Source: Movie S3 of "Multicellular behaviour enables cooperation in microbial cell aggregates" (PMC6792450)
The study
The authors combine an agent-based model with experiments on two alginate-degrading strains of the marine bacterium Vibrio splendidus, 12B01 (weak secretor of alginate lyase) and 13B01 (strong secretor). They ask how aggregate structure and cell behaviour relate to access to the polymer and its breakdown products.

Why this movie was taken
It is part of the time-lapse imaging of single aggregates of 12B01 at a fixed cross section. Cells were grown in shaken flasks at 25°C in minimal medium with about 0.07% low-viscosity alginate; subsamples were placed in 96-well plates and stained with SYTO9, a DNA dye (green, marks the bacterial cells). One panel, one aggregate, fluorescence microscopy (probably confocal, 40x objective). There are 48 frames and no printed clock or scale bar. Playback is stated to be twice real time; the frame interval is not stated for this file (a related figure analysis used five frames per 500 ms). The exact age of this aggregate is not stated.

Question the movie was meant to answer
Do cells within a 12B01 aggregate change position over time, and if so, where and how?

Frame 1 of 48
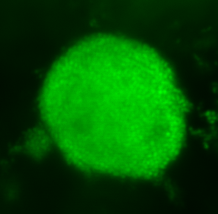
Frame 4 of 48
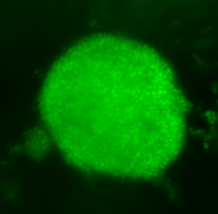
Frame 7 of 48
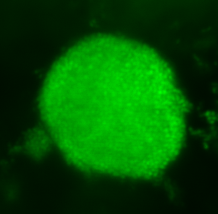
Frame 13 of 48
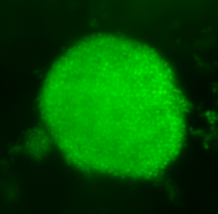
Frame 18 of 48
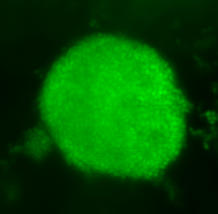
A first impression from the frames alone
The motile core loses mobility within the movie while the held rim does not change. The notes measured that the core's fine grain carries over between frames with a correlation of about 0.37 early, 0.56 by mid-movie, and 0.64 to 0.7 at the end. By eye, late steps (45 to 48) also preserve more spots and dips than early steps (1 to 7). Rim texture, outline and held-layer depth stay the same, which argues against a large focus or stage shift. If frames are about 0.1 s apart, the decline takes only seconds, far too fast for growth or new gene expression. It would need a fast physiological cause, such as oxygen or proton-motive-force collapse or light damage to dyed cells, or a mechanical one, such as cells jamming. The background does not mention slowing. The cause is inference.

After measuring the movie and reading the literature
Swimming core of one bacterial cluster slows down
In a film of one bacterial cluster, the cells churning in its middle slow to roughly a third to a half of their starting speed while the packed outer shell stays almost still; the cause is untested, with the microscope's own light the leading suspect, and the authors do not mention the slowing.

The slowing is seen; its cause is not. No light-dose, dark-recovery or oxygen test can be run on these files, and the evidence is one aggregate.

Cells in the middle of this Vibrio splendidus 12B01 aggregate churn throughout the film, inside a shell whose cells hold their places. The churning weakens. The core's fine pattern is preserved between successive frames at 0.42 in the first quarter and 0.64 in the last, while the rim stays at 0.99. Of 50 core blocks, 47 trend upward, 40 of them significantly, and none falls significantly. Displacement drops from 2.2 to 0.8 pixels per frame, and late frames sampled every third frame move about as far as early consecutive ones, so cells slow roughly threefold; other measures give nearer twofold. The pattern lives longer while its long-term plateau changes little, which points to slower movement more than to stuck cells.

Duplicates, drift, dimming and blur do not reproduce this. A neighbouring small aggregate shows no change. A changing frame interval cannot be strictly excluded because no clock exists. The shell is not quite constant: the held layer deepens by 1-2 pixels.

My leading inference, at about 0.45, is that excitation light impairs the dyed cells. The whole field fades by about 9%, and light in this range is reported to slow and paralyse bacteria. Several measurements do not help it. Local slowing does not follow local brightness, and changes in similarity do not follow step-to-step fading. The other 12B01 movie, of a hollow aggregate, does not slow, but its entire fading equals what this film reached by frame 16, so it cannot decide. The two 13B01 movies do not show it, and a Vibrio cholerae strain speeds up in blue light. Oxygen or energy loss is weaker: the innermost ring slows most, but the trend with depth over 50 blocks is not significant, and published oxygen-limited decay took tens of minutes in a larger chamber. Ordinary fluctuation remains open. Crowding is unlikely.

The paper reports the mixing and shows one five-frame velocity map of what appears to be this aggregate, without a time course; the supplement pages viewed add none. Its timing statements conflict, so the film lasts about 5 or 96 seconds. The nearest opened work is light-stopped Serratia swarms. What is left is modest: a mixing speed taken from this film depends on which frames are used.

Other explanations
1. Natural fluctuation or a bout of mixing ending, about 0.2. For: n = 1, short record, flow pattern changes every frame (velocity autocorrelation near 0). Against: sustained decline across the core, 47 of 50 blocks.
2. Oxygen or energy depletion, about 0.17. For: in rings, the innermost (50-70 px) has the lowest late/early decorrelation, 0.51 [0.45-0.58] against 0.64-0.70. Against: over 50 blocks the depth trend is not significant (rho -0.23, p 0.10); no reason for onset during filming; published oxygen-limited decay takes tens of minutes in a larger channel. Light-driven oxygen use could combine both.
3. Frame interval shortening or other imaging artefact, about 0.08. No clock exists. Constant fading per frame shows constant exposure at most, not constant interval; outside objects are too still to be a clock. Dimming and blur are excluded as causes.
4. Settling after pipetting, about 0.06; time since plating is unstated.
5. Jamming or crowding, about 0.04. Against: core/rim brightness 1.40-1.41 and area constant; for: the slight thickening of the held layer.

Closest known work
PMC6299137 (opened), the nearest: dense Serratia swarms immobilised by intense microscope light, not immediately and sometimes reversibly. Same: loss of collective motion in a dense motile group. Differs: deliberate, mercury lamp with UV, agar swarm, no SYTO9 or aggregate. New here is only the progressive slowing inside one 12B01 aggregate, with cause untested.
PMC9145994 (opened): bacterial turbulence decays as oxygen is used, over 100 min in a channel.
PMC13079933 (opened): blue light speeds up a V. cholerae strain; opposite sign, single swimmers.
PMC7193368 (opened): blue and violet imaging light arrests bacterial growth; the passages read concern growth, not swimming.
PMC6792450 (source, opened): mixing reported, decline not.

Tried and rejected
Duplicate frames, drift, area change; dimming and blur, on both similarity and displacement; more stuck cells as the main cause (plateau nearly constant); inward growth of the held layer as sole cause (1-2 px, deep core also slows); density rise beyond frame 1. Withdrawn: that a lag precedes slowing, that the centre clearly slows most, and that S4 supports light damage by itself. Failed: outside objects as a clock, and recovery of the frame rate.

